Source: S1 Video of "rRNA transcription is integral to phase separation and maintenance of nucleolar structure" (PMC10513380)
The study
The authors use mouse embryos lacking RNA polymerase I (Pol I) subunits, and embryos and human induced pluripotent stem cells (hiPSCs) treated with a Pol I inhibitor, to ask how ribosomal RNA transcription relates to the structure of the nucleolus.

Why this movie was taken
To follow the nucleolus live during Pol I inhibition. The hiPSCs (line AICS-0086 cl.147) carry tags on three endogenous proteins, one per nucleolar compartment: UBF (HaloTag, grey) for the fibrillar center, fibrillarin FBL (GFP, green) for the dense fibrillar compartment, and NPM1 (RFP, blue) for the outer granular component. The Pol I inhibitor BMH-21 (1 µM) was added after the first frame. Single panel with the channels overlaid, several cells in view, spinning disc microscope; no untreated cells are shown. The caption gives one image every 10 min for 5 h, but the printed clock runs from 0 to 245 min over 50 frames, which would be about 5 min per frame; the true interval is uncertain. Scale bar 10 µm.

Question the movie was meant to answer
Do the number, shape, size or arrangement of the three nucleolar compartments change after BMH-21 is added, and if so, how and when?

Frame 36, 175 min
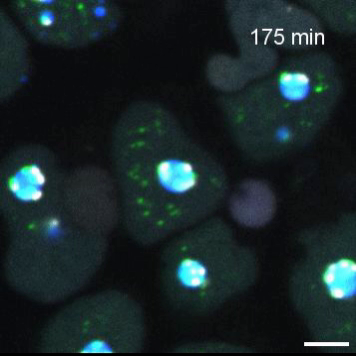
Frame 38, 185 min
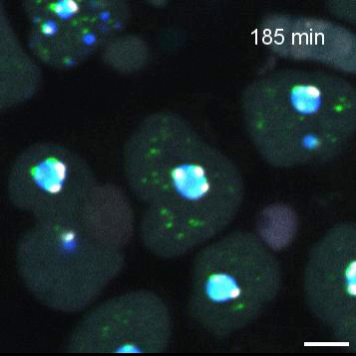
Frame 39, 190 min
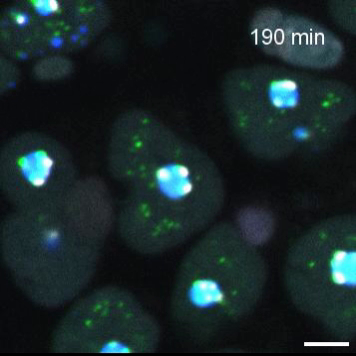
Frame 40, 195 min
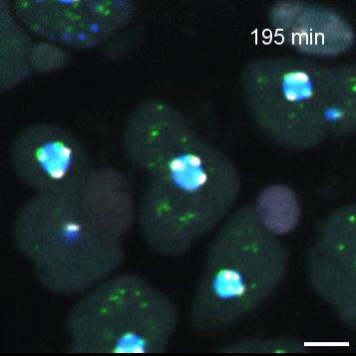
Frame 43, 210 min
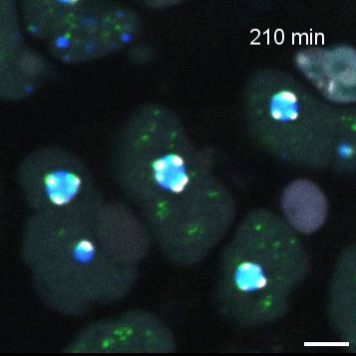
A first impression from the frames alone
Extranucleolar FBL puncta become abundant about an hour after capping begins, in clusters and short rows. Sparse FBL puncta exist from the start, but they become prominent in several nuclei only from about 165-180 min, when UBF caps are largely established. In the central nucleus they lie in grouped patches, doublets and short streaks that keep similar groupings while the nucleus changes shape (frames 37-49). The lag suggests a second, slower step after UBF segregation, such as FBL leaving nucleoli or assembling from a growing soluble pool. The grouping suggests attachment to a scaffold or to chromatin rather than free droplets. Cajal bodies normally contain FBL but are usually few per nucleus, so this many would be unusual for them. The companion untreated field reportedly shows no such rise.

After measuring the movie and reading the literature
Fibrillarin dots appear outside nucleoli after Pol I block
In 4 of 6 followed human stem-cell nuclei, small dots of the nucleolar protein fibrillarin increased outside the nucleolus after ribosomal RNA production was blocked; the paper's own pictures show such dots, and they were already described for another Pol I blocking drug.

What cannot be tested comes first. No coilin, SMN or snoRNA marker, photoconversion or z-stack exists here, so what the dots are and where their fibrillarin comes from are open. Two tests of the scaffold idea came out against it: clustering appears in 8 of 17 late frames of the central nucleus but 1 of 9 in the lower-middle, and the pattern's similarity falls to the null within eight frames.

The dots themselves are seen. Fibrillarin, a protein of the dense fibrillar compartment, increases as nucleoplasmic points in 4 of 6 followed nuclei: central about 1 to 16, lower-middle about 1 to 9, upper-right 0-1 to about 10, and the cropped bottom nucleus up to 9.6. The left nucleus does not rise, nor the right one before it leaves the field. Counts do not follow nucleolar sharpness in the two nuclei tested, and the dots of three nuclei lack UBF and NPM1 peaks. Some outlines merge with neighbours, which may inflate the upper-right peak, and whole-field density only doubles.

The late wave is an increase, not an onset: the central nucleus already had about 8 dots well before frame 34. That two-step course is clear in one nucleus. The 'hour' is uncalibrated, because Methods, clock and the Fig 3 stills disagree.

The one other testable movie repeats the rise. Among treated, unfragmented nuclei, nucleus-frames with five or more dots go from 0 of 49 to 18% of 45, against 0 of 34 in late controls. Most treated nucleus-frames, 82%, stay below five, and the diffuse green rise of the main movie is not reproduced there (0.7 grey levels).

The paper pictures the dots without discussing them in the passages read. Fig 3G shows them in this very field and Fig 4M,P in most non-outlined treated nuclei, while the text keeps dispersed puncta for divided cells and Fig 3H evidently counts nucleolar compartments only.

The phenotype is known. CX-5461 moves HeLa fibrillarin to numerous nucleoplasmic foci that appear to overlap coilin, with Cajal bodies rising from 2-3 to about 10; its authors suggest a general sign of Pol I inhibition. This weakens the argument that high numbers exclude Cajal bodies, though up to 20 in one section is more than they report. Foci near speckles in p53-deficient cells leave a minority alternative. What remains new is live timing in stem cells, from few nuclei and an uncertain clock.

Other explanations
1. Focal drift or framing as main cause: about 8%. For: single section, drifting field, abrupt jump at frames 34-37 in central and upper-right. Against: no link to sharpness in the 2 nuclei tested with usable data; S3 and Fig 4M agree. It may shape the apparent onset. Full z-stacks are not available.
2. Post-mitotic fragments: under 5% for the 4 risers, which keep a main nucleolus, are not seen dividing, and (3 tested) lack UBF/NPM1 peaks in the dots. It fits the top-left nucleus with separate NPM1 droplets.
3. Drug or stress autofluorescence: about 5% for dots; open for the diffuse rise. Against dots: nuclear only, and nearly absent in the left nucleus of the same field. No untagged drug control exists here.
4. FBL on speckles, G4 chromatin or another scaffold: about 10%. For: weak clustering in 1 nucleus; partial SC35/G4 apposition reported in p53-deficient cells. Against: 1 of 9 frames in the second nucleus tested; pattern similarity gone by lag 8; no marker.

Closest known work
Nearest: PMC5348036 (opened): CX-5461 moves FBL in HeLa to caps and numerous nucleoplasmic foci appearing to co-localise with coilin; Cajal bodies 2-3 to about 10; it cites low actinomycin D in Hep-2 and suggests a general sign of Pol I inhibition. Same phenotype; differs in drug and cells, and is fixed. Left as new: only live timing in hiPSCs under BMH-21, on an uncalibrated clock.
PMC12937983 (opened): FBL foci after doxorubicin or ActD in p53-deficient cells, partly near SC35/G4; wild-type cells keep caps at 16 h. Here caps and foci coexist.
PMC9385865 (opened): CX-5461 live FBL for 1 h, fewer nucleolar foci; scheme has FBL entering nucleoplasm with high ActD; no nucleoplasmic foci in passages read.
PMC10723795 (opened): BMH-21 caps; no FBL foci in passages read.
PMC10652021 (opened): FBL, SMN, coilin after UV.
PMC10790272 (opened): Cajal body stress with platinum drugs.
PMC4147329 (opened): BMH-21; no FBL passages found.

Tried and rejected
Focus as sole cause: not supported by the sharpness test in 2 nuclei; the same test was unusable for bottom, right. UBF/NPM1 fragments: not supported in the 3 nuclei measured. General clustering: came out against (1 of 9 frames in lower-middle). Long-lived groupings: came out against (null by lag 8). Calibrated one-hour lag: rejected, since clock, Methods (10 min) and Fig 3 labels disagree. General rise in diffuse FBL: not reproduced in S3. Not run for lack of material: whole-volume counts, coilin/SMN/snoRNA stains, photoconversion, untagged drug control.

